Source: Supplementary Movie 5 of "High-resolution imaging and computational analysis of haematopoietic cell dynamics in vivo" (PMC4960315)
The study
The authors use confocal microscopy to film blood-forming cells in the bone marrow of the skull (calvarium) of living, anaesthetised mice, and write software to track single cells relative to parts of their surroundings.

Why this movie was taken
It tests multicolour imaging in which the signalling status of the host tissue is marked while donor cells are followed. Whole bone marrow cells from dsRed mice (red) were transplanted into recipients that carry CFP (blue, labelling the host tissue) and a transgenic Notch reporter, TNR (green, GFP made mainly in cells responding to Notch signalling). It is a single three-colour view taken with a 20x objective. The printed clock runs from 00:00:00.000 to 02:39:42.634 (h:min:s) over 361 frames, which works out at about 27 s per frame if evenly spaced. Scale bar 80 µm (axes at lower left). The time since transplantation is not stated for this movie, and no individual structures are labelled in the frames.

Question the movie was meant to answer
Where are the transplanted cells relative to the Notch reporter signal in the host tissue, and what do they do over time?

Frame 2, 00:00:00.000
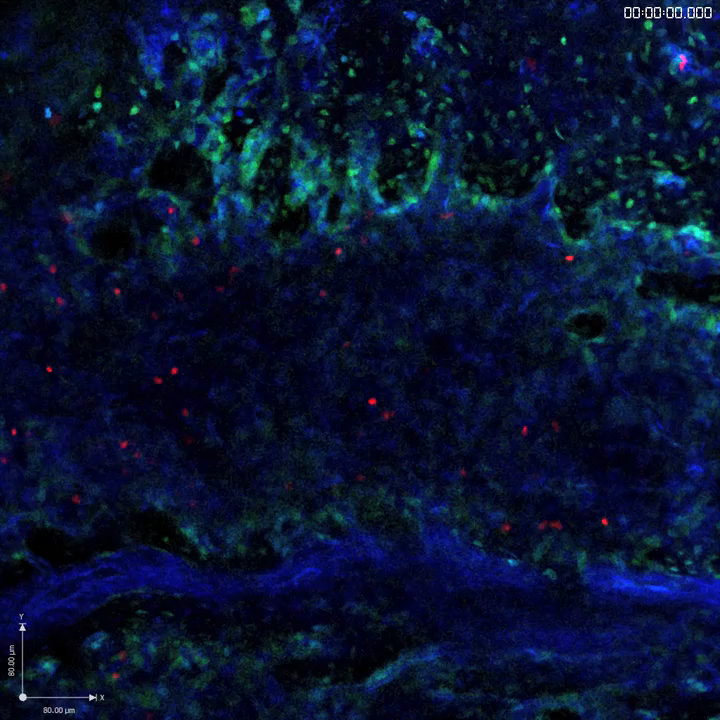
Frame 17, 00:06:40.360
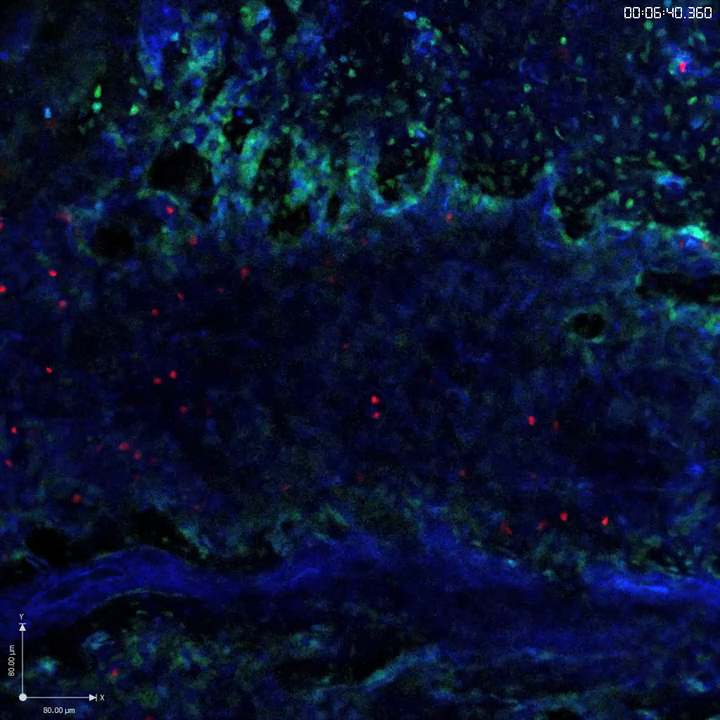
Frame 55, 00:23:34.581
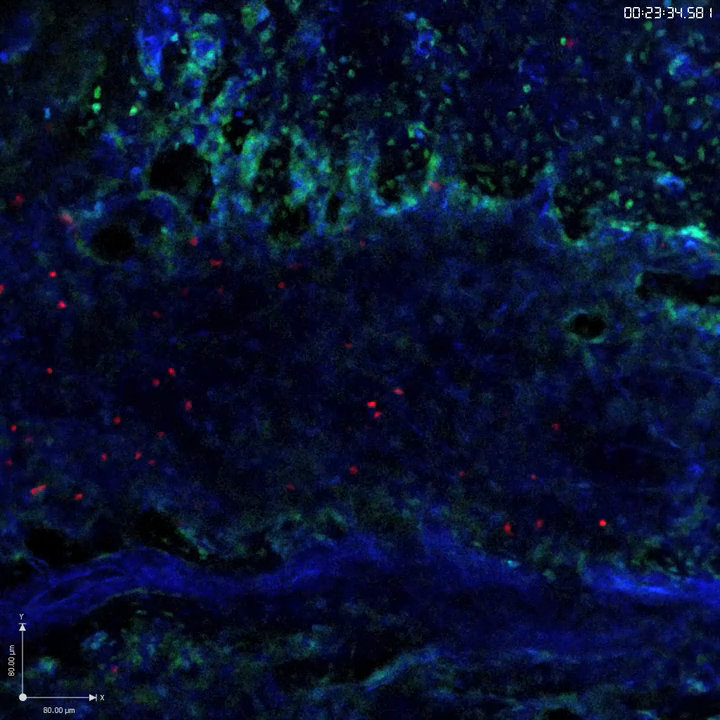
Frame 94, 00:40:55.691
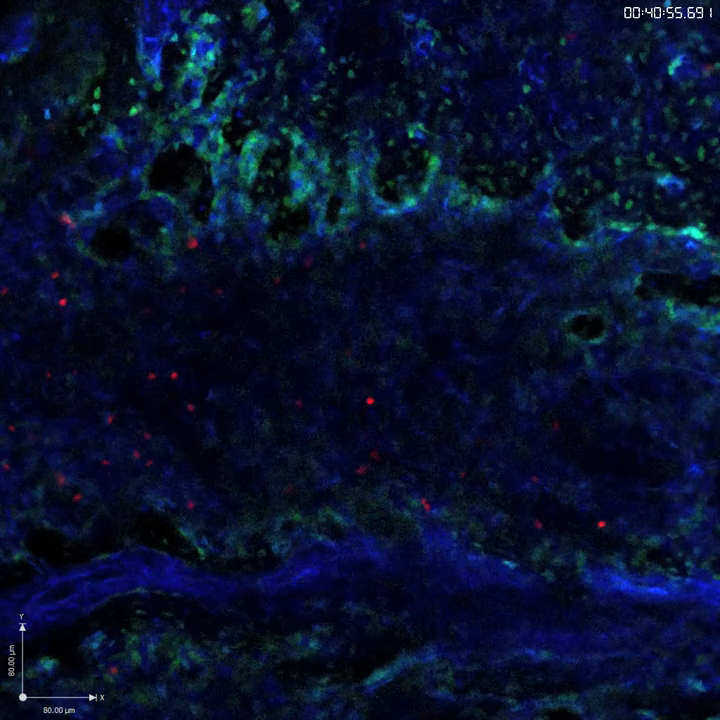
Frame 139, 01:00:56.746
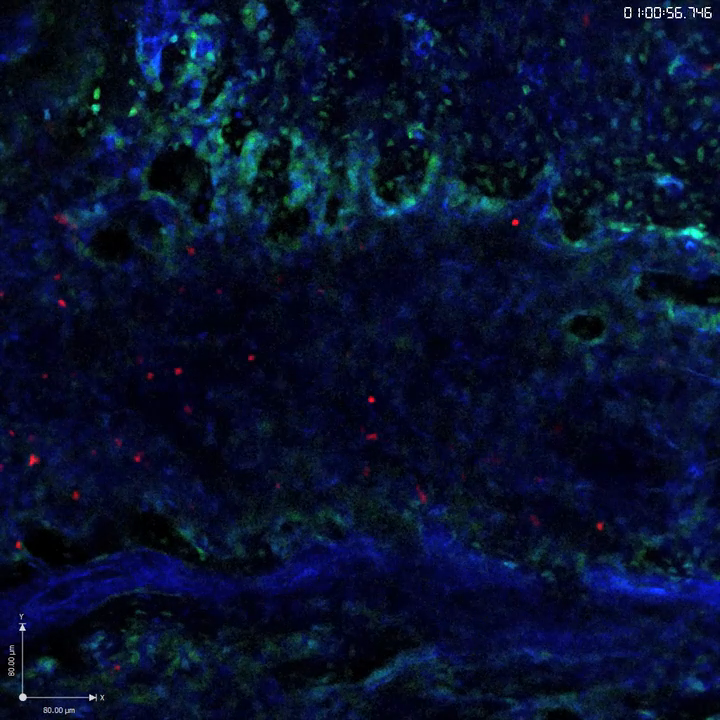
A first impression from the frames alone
A donor crawls from the marrow border up a Notch-responding projection and is last seen beyond its tip, in bone-like tissue. Seen: the donor waits at the border, enters the projection base, overlaps its TNR-bright tip near frame 73 and is a faint spot just past the tip at frame 84. It speeds up from about 2 to about 5 µm/min on the projection. Established: blood vessels and canals pass through bone and connect with marrow, and leukocytes can use them. Inference: the projection may be a vessel or lined canal entering bone, with TNR marking its wall. That would make the TNR-rich tissue a doorway out of this plane of marrow rather than a holding niche. Plain mineralised matrix should not admit a crawling cell, so the position past the tip needs explaining.

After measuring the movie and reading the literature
Donor cell crawls into cleft between bone-like lobes
One transplanted blood cell (1 cell, 1 movie) crawls from the marrow edge into a strip of soft tissue between two bone-like lobes, overlaps the Notch-reporting lining for a few minutes, crosses the strip and fades from view; whether it went into bone or simply left the imaged plane cannot be told.

What cannot be tested comes first: the movie is a single plane without bone, vessel or depth information, so whether this cell entered a canal, and whether it touched the Notch-reporting tissue, stays open. Everything below concerns 1 donor at 1 projection.

The movement is real. A single red donor can be followed from frame 26 to frame 88. It rises from the marrow, pauses at the border, moves to the base of a green reporter strip, passes along that strip to its tip at frame 73, and fades near (460,138). It travels 93 um net; local drift is at most 0.55 px.

Two parts of the description do not hold as written. First, the projection does not speed the cell up. Pauses of about 1 um/min alternate with bursts that are alike in marrow (5.4), at the border (6.2), on the strip (6.2) and beyond it (6.3 um/min). Of 87 automatic tracks, 17 reach 5 um/min. Second, the ending is not clearly inside bone. Averaged frames show a CFP-positive strip between two dark lobes, with the green strip along its left side. The cell crosses to the right rim of this strip, where the strip becomes indistinct.

My reading, inferred, is a soft-tissue recess between bone lobes. The green strip is continuous with the rim of the left lobe, and the authors report reporter activity around bone and at the endosteum. The red signal dwindles over several frames while the cell keeps moving, as expected when leaving the plane; in another field, marrow tongues shift greatly with depth.

Some measurements speak against a tidy version. The green dip under the donor is inconsistent between frames and within the null, so passage above or below the strip is not excluded. Three other donors lie in or beside the bone-like zone, one of them with little visible CFP around it and one crossing a dark gap; none was seen entering from marrow. They keep a canal or hidden soft space possible. Channels through skull bone are established, but no lumen is visible here.

The paper shows this field as a still and mentions association with reporter-positive cells, without describing this path. What is left as new is one unreported path of an ordinary kind. The 'doorway' idea is untested: 1 cell, 1 plane, 0 repeats.

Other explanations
1. Vessel or lined canal entering bone, used as an exit (first reader). About 20%. Needs a lumen, vessel label and depth: none available. For: narrow CFP strip about 25 px wide, TNR on its wall, directed path, a donor in a CFP/TNR pocket at (690-716,60) deeper in the bone-like zone. Against: no lumen visible; strong TNR on one side only, as part of the lobe's rim; the cell crosses sideways at the end. About 6 um/min does not fit carriage in blood flow (paper Fig. 3f, about 10^4 um/h and above in vessels), but does not exclude crawling on a vessel wall.
2. Passage above or below the strip; overlap by projection only. About 17%. The available test did not exclude it: green at the cell is 0.88-0.97 of baseline in frames 66-75 with the rest of the strip at 1.01-1.05, but it is 0.98-1.05 in frames 62-65 and 1.00-1.25 in frames 76-78, and the mean core/far ratio (0.95) lies within the single-frame cell-free null (95% range 0.84-1.18). A null using runs of consecutive frames was not made.
3. Two donors joined, or drift. Under 3%.
4. Notch-rich tissue accelerates the cell. Not supported: equal bursts in marrow.

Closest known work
Nearest: PMC4960315 (opened), same movie; reports TNR at bone and endosteal surfaces and tracks other donors relative to endosteum. Left as new: only this one path.
PMC5669471 (opened, passages): DsRed/H2B-GFP donors migrate in mouse calvarial marrow and two enter a vascular sinus; no Notch reporter, no bone cleft, 6 min interval.
PMC9555619 (opened, passages): trans-cortical vessels in channels of mouse temporal bone potentially recruit marrow myeloid cells; fixed tissue, no single-cell crawling.
PMC9680159 (opened, passages): commentary citing vascular channels between skull marrow and brain surface that permit myeloid migration; no TNR.
PMC10957947 (abstract only): trans-cortical vessels connect marrow with the external circulation; no donor tracking.

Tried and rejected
Speed-up specific to the projection: rejected, equal bursts before it. Same-plane test by loss of green under the donor: inconclusive, within the null. Drift and duplicated frames: excluded as causes. Other donors using this cleft: 0 sustained tracks; only brief faint spots later. Five other movies: surveyed as projections and stills, not tracked; no comparable test possible. Nine literature searches (titles and abstracts only) gave no paper describing a donor crawling along TNR-positive bone lining into bone.
Not run, because the data lack it: 3D position, bone signal, vessel or endothelial label, donor identity.

